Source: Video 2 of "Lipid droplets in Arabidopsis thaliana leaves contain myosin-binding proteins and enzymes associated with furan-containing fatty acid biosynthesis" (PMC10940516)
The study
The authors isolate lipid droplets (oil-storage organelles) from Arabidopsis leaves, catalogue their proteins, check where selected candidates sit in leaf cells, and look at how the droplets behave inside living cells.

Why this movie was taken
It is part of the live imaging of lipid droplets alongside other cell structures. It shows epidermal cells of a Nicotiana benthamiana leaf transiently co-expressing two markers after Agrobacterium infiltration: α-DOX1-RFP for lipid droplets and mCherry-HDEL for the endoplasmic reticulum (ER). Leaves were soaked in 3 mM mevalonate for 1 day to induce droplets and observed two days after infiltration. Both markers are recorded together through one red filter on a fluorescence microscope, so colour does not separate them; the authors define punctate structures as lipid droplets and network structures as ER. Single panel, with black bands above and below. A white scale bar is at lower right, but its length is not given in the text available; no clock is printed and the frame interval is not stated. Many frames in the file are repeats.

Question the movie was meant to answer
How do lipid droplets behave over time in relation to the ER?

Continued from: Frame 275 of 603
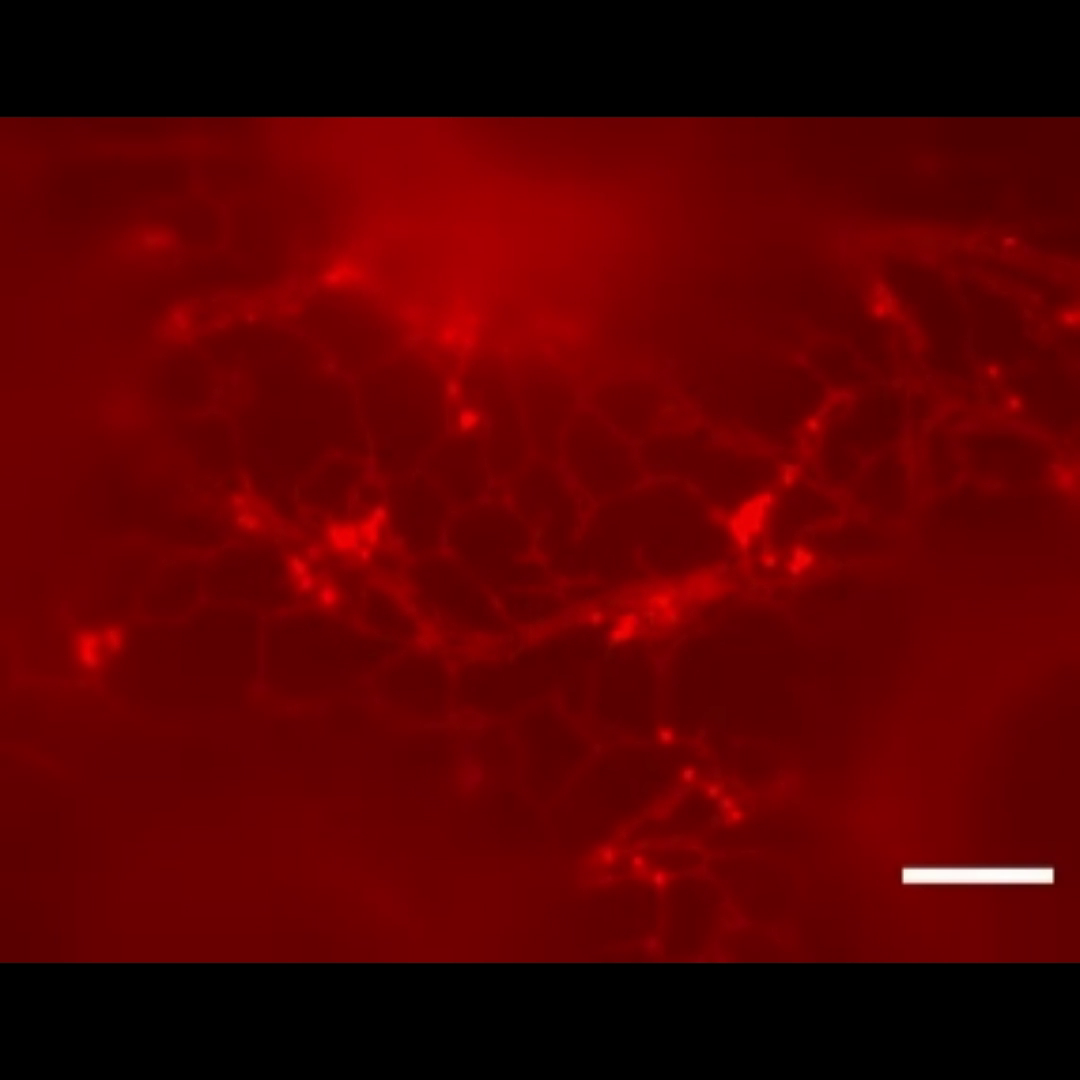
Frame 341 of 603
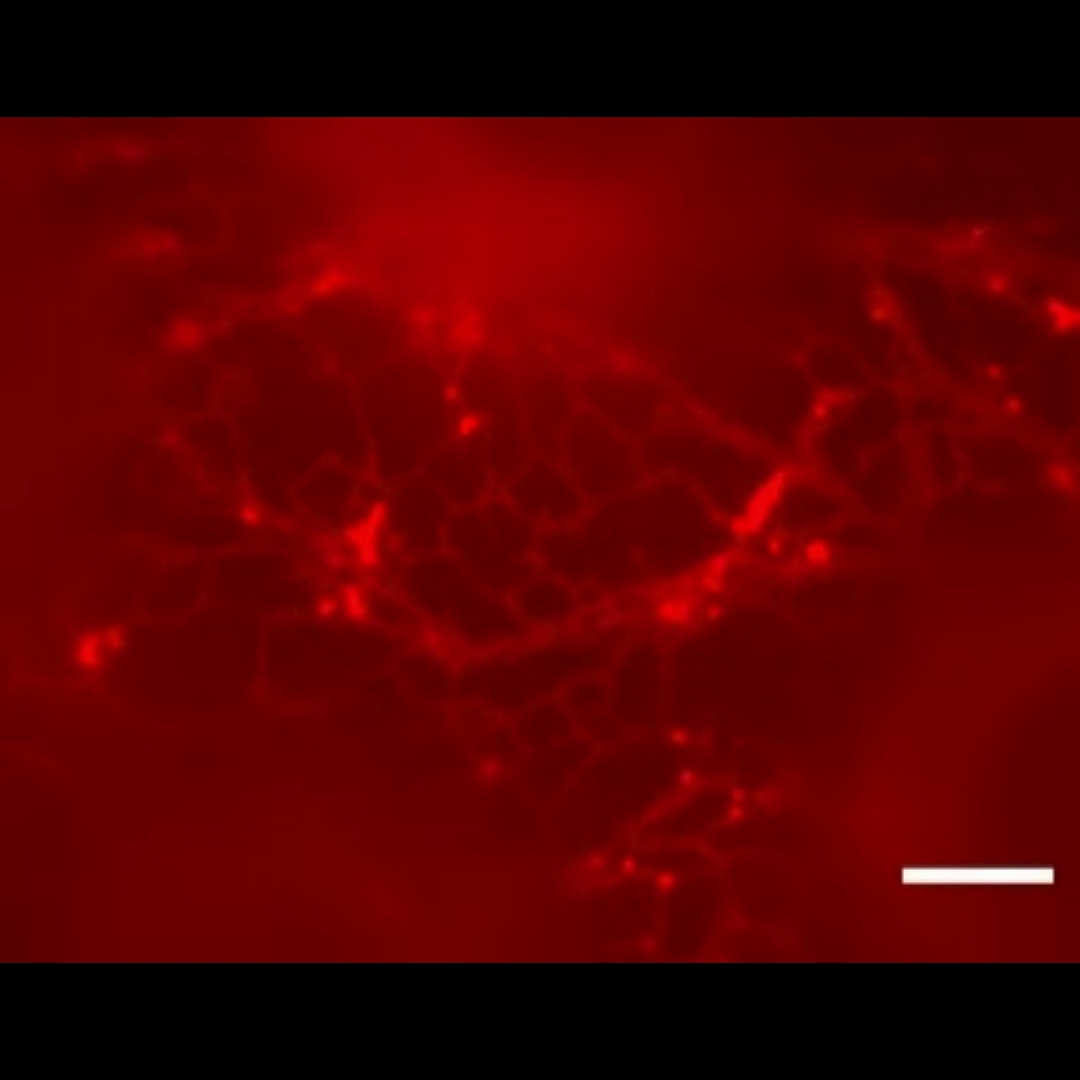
The central lipid droplet group keeps creeping along its ER cable toward the large parked cluster. Its trailing droplet closes up midway, and the group passes through a short chain before compacting again, which fits a loose convoy rather than one fused body. The parked cluster meanwhile stretches into a rod along the strand where its arm of puncta lay, probably as droplets line up on the same bundle.

The ER behind the convoy loosens. The cable becomes thinner and less even, and small polygons form on both flanks, so bundling is reversible. Another straight strand strengthens above, leading to the rod's tip. Actomyosin probably drives both changes, but droplets and ER need not be attached to share it.

On the opposite side, the lower puncta of the cluster move toward the oblique strand and bunch there. A faint, isolated body below the network, present since the start, abruptly sharpens late in the interval, probably by coming into focus. Far-edge droplets enter or move inward while a nearby pair stays parked, again consistent with local control.

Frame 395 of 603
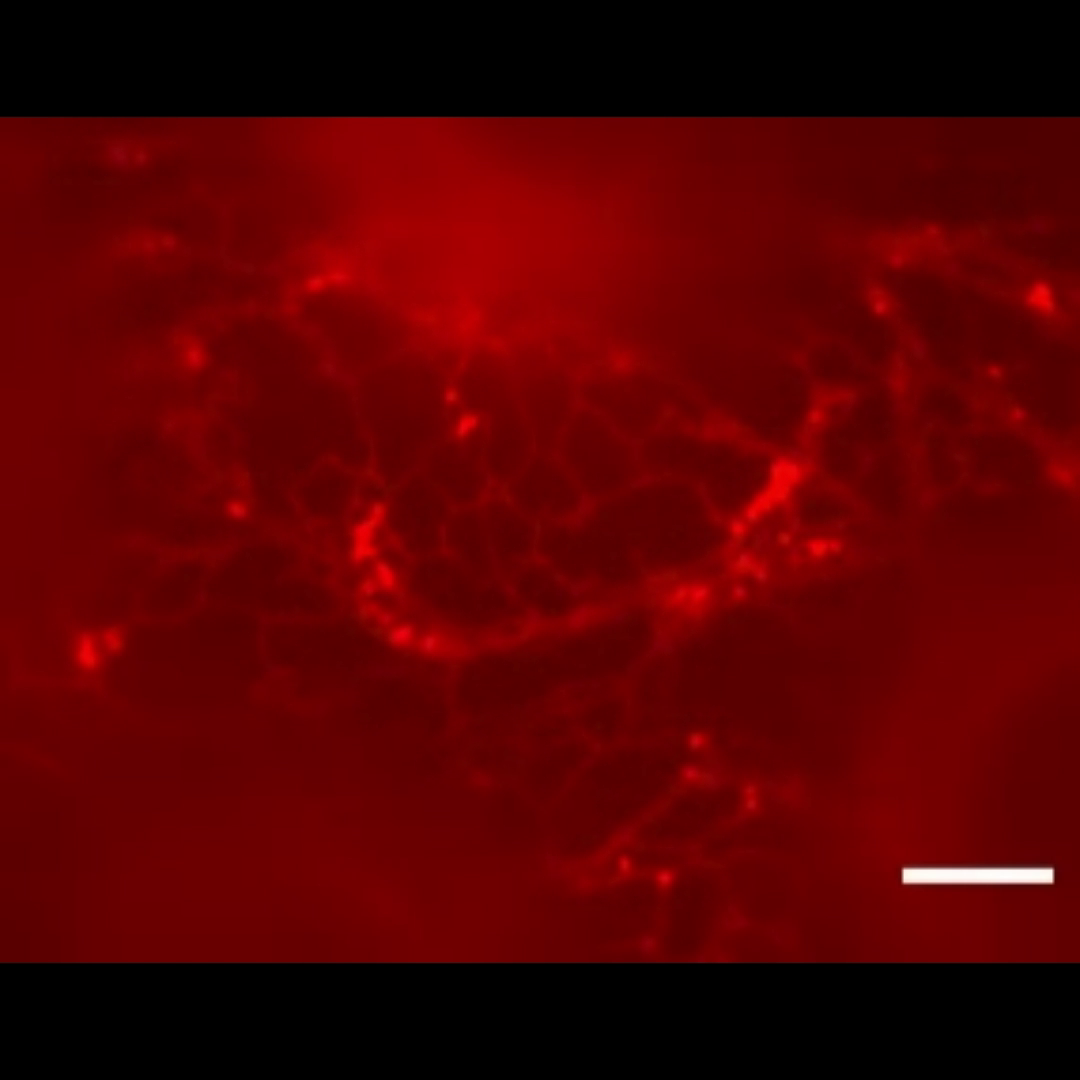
The cluster opposite the far edge now feeds lipid droplets onto the oblique ER strand. Its lower puncta first bunch beside the strand; a leading few then appear farther along it, and late in the interval the gaps fill until a curved row of separate droplets runs from the main body toward the central cable. This unpacking shows again that clustering was not fusion.

The ER changes along the same route: the oblique strand and cable merge into one smooth arc, while the small polygons below lose definition and two near-parallel tubules there draw into one slanting strand. Probably an actin bundle gathers the ER and guides the droplets, since polygons just above the arc largely persist.

The central group advances only slightly and its members spread out. The rod concentrates at its upper end while puncta separate below, so that alignment was also temporary. A bright far-edge body moves inward past a nearly parked pair, and the faint body below the network dims again, probably by leaving focus.

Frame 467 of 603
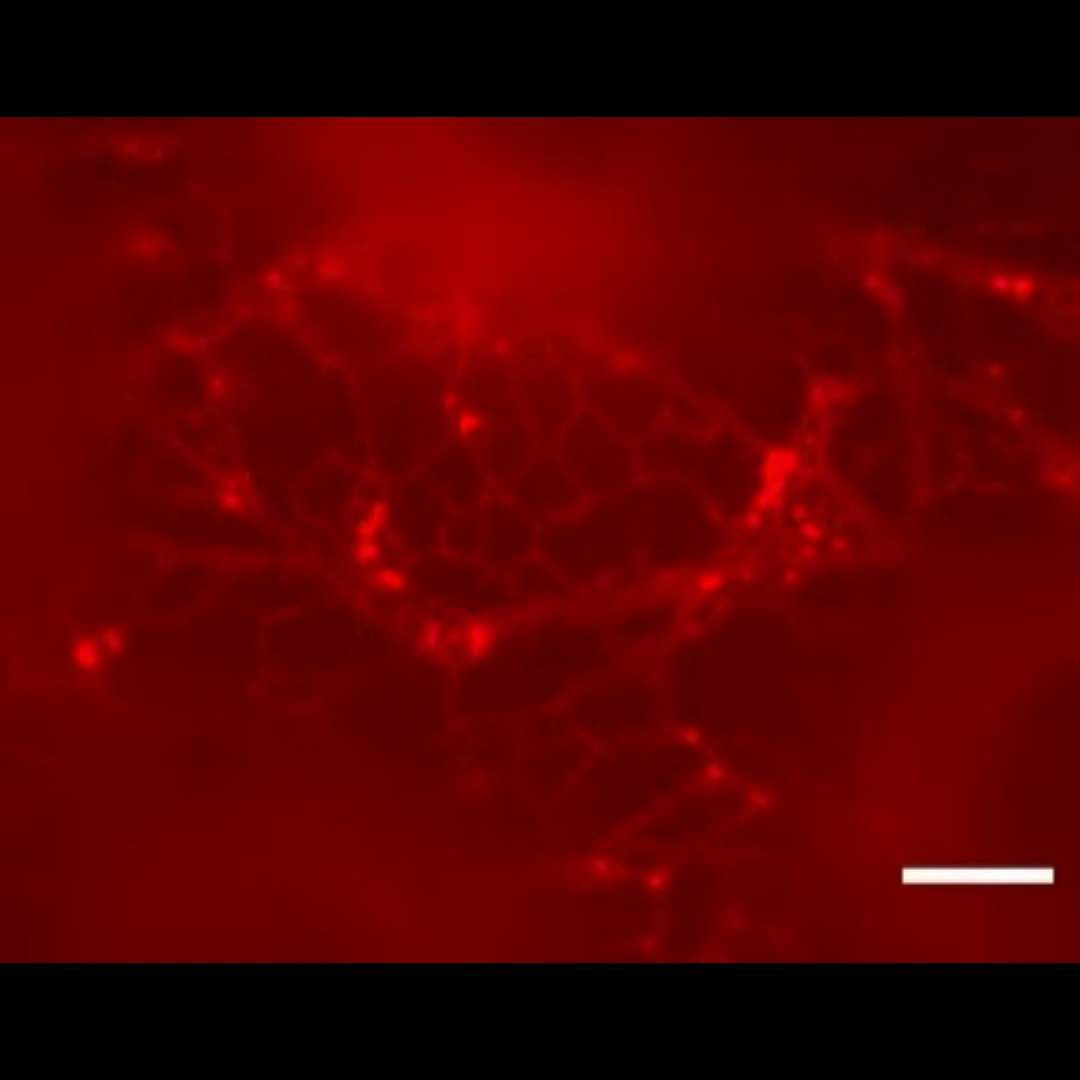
The row of lipid droplets unpacking from the cluster opposite the far edge now splits: its leading members advance steadily along the arc onto the central ER cable, while the rest stay near the main body. A gap opens between them, and the leaders bunch without losing their separate puncta. The central group ahead compacts and only creeps the same way, so droplets on one cable move at different speeds. That fits individual motor engagement or tethering better than uniform flow or the cable sliding as a unit.

The cable loosens as they travel. It frays into finer strands and polygons reopen on its lower side, while a straight strand strengthens behind the row, so bundling probably shifts with underlying actin. Polygons above mostly persist.

Below, one droplet shifts sideways with the end of its ER tubule, again favouring association without proving attachment. The bright far-edge body lingers, then late divides into two puncta, the leading one pulling ahead inward. It was therefore a cluster. The nearby pair stays parked.

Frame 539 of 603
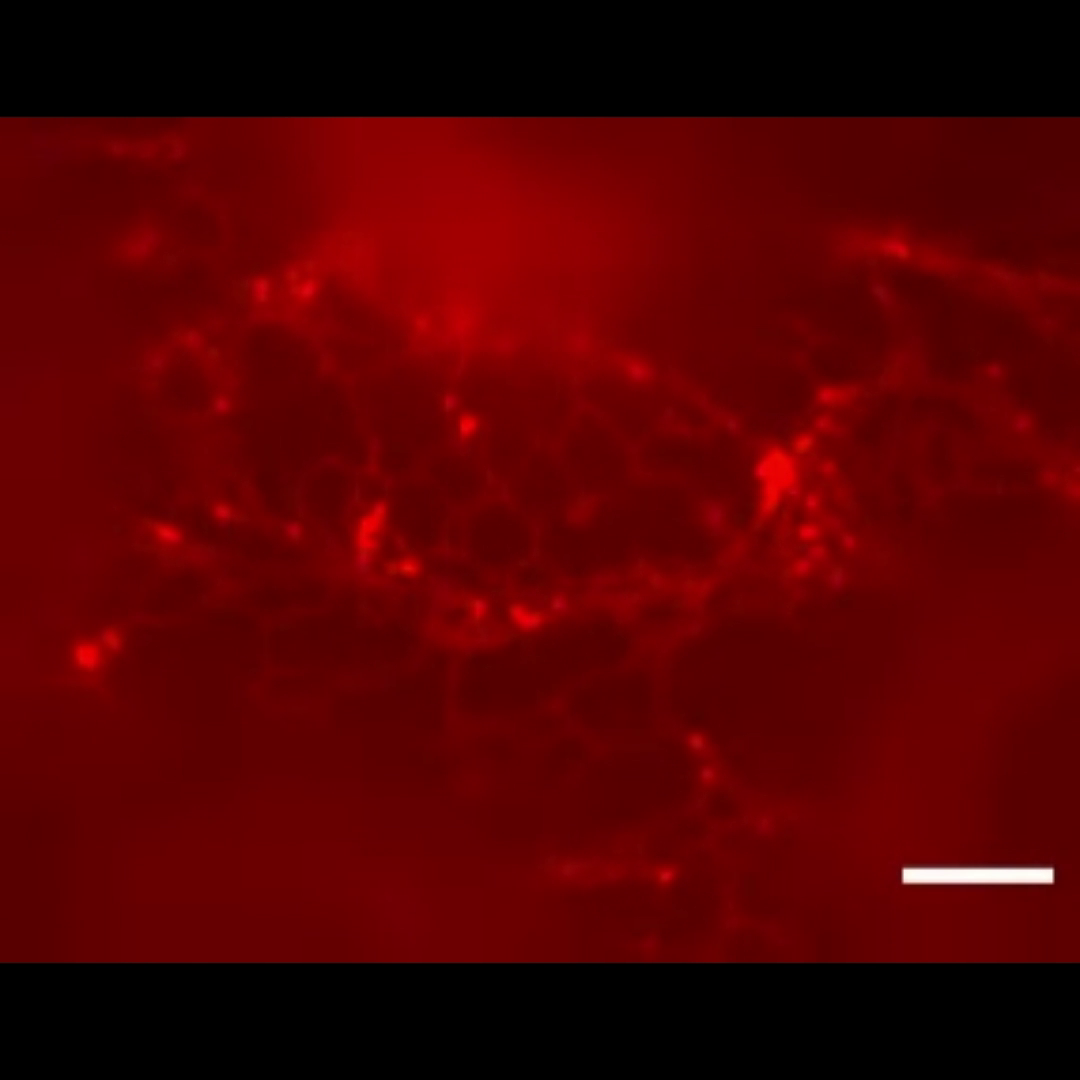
Lipid droplets and the ER cable are both dispersing along the central route, though the droplets keep moving the same way. The leading group from the cluster opposite the far edge opens into a row of puncta that advances steadily while its parent body stays parked. Beneath it the thick cable frays into lacy mesh, so transport does not require smoothly bundled ER; a thin actin track, unlabelled here, probably persists.

Ahead of it, the old central group finally completes its journey: it draws out lengthwise, runs up the end of the cable and breaks into puncta beside the large parked cluster. That cluster's core rounds up as nearby droplets spread out, some strung along the strand above, consistent with capture and release.

Behind the parent body, a compact droplet mass draws out and splits; one piece moves inward as a brighter body appears behind it and follows. At the far edge, the two pieces of the divided body travel steadily inward past the parked pair, and the leading one fades into the haze at the strand's end.

Behind the parent body too, ER tubules rearrange into a clearer ring with droplets on its rim, consistent with association but not proof of attachment.

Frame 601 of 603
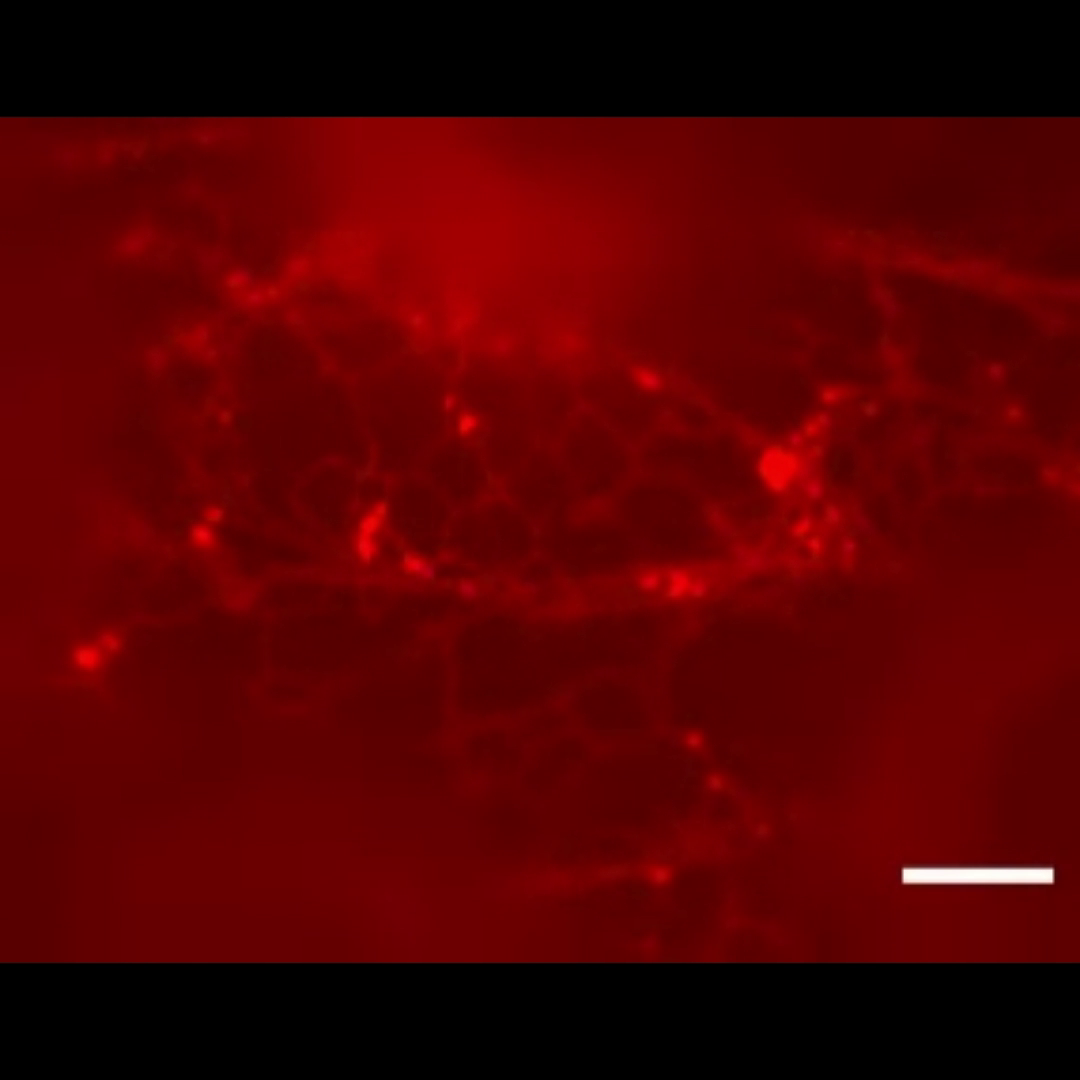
The lead lipid droplet convoy runs along the central ER route toward the large parked cluster, its leader about twice as fast on average as in the previous interval, with a surge early on. The row first lengthens by about a quarter as the leader pulls ahead, then shortens to roughly half that length as the trailing droplet catches up, leaving a tight group of still separate puncta. This change in spacing again argues against the cable simply carrying them as a unit. Behind it, the parent cluster stays parked while a small droplet appears ahead of it on the cable, probably the next to leave.

The frayed ER regathers into a broad, smoother band as the convoy passes, while polygons above persist. Bundling is therefore reversible and not required for transport; both probably depend on unlabelled actin and myosin XI.

The large cluster draws in its tail, and a droplet on the strand above creeps toward it. Behind the parent cluster, the two moving droplet bodies close up, and the nearby ER ring loses definition.

Overall, droplets stay close to the ER and often follow its strands, yet stop, reverse and regroup individually. The movie supports close association, but cannot establish membrane attachment.

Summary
In this leaf epidermal cell, lipid droplets occupy a thin cortical layer with a dynamic ER network. Many ER polygons persist, while strands bundle and fray, probably through actomyosin, which is unlabelled. Frame numbers give order only, because the interval is unknown.

At frame 1, droplets sit as separate puncta and dense clusters on or beside ER strands. By frame 67, some travel, one of them along an existing tubule, while others stay parked. By frame 155, that droplet has reversed and the central group has compacted; by 187 the group loosens again, so crowding there was not fusion. By 275, ER mesh consolidates into a cable as droplets gather on it. By 395, a cluster unpacks into a row of droplets along a smooth ER arc. From 467 to 601, its leading droplets advance toward a large parked cluster, which the old central group reaches by about 511; the cable frays by 539 and regathers by 601. The parent cluster remains behind. Droplets thus alternate between parking, transport and regrouping.

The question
Droplets remain close to the ER and often follow its strands, but they move, stop and reverse individually. The oblique-tubule run (frames 1–67), the return along repositioned tubules (115–187) and the convoy along the arc and cable (395–601) show this best. Sideways shifts with a strand (187–221) and a tubule end (395–467) favour physical association.

The movie answers the question partly. It shows dynamic proximity and shared routes clearly, but not membrane attachment: both markers share one channel, an unlabelled actin track could guide both structures, and droplets are identified only by shape. The actin explanation is realistic: in the study's companion Lifeact movie, stained droplets travel one way along a labelled actin bundle, pausing individually, and in Arabidopsis leaf epidermis lipid-body transport needs F-actin and myosins XI (PMC7073070). Without a time scale, absolute speeds cannot be given, and one cell cannot show how general the behaviour is.

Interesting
1. A bright pair at the edge of the network, and another among the upper polygons, shift by less than about a twentieth of the scale bar from frame 1 to 601 while neighbours travel. They may be held at stable ER or plasma-membrane contact sites. I am confident of the parking but not its cause. Co-imaging a contact-site marker such as VAP27, then disrupting actin with latrunculin B, would test this.

2. Cable bundling sometimes coincides with droplet gathering (221–275), yet droplets advance over frayed ER (467–539). Actin may organise both separately. I am moderately sure that smooth bundling is unnecessary. Three-channel imaging with Lifeact, plus myosin XI inhibition, would test the mechanism.

3. The large cluster changes from a rod (341–395) to a compact round body (539–601). This could be tight packing, fusion or dense ER; I cannot choose. A neutral-lipid dye with a spectrally separate ER marker, super-resolution imaging and electron microscopy could distinguish these.

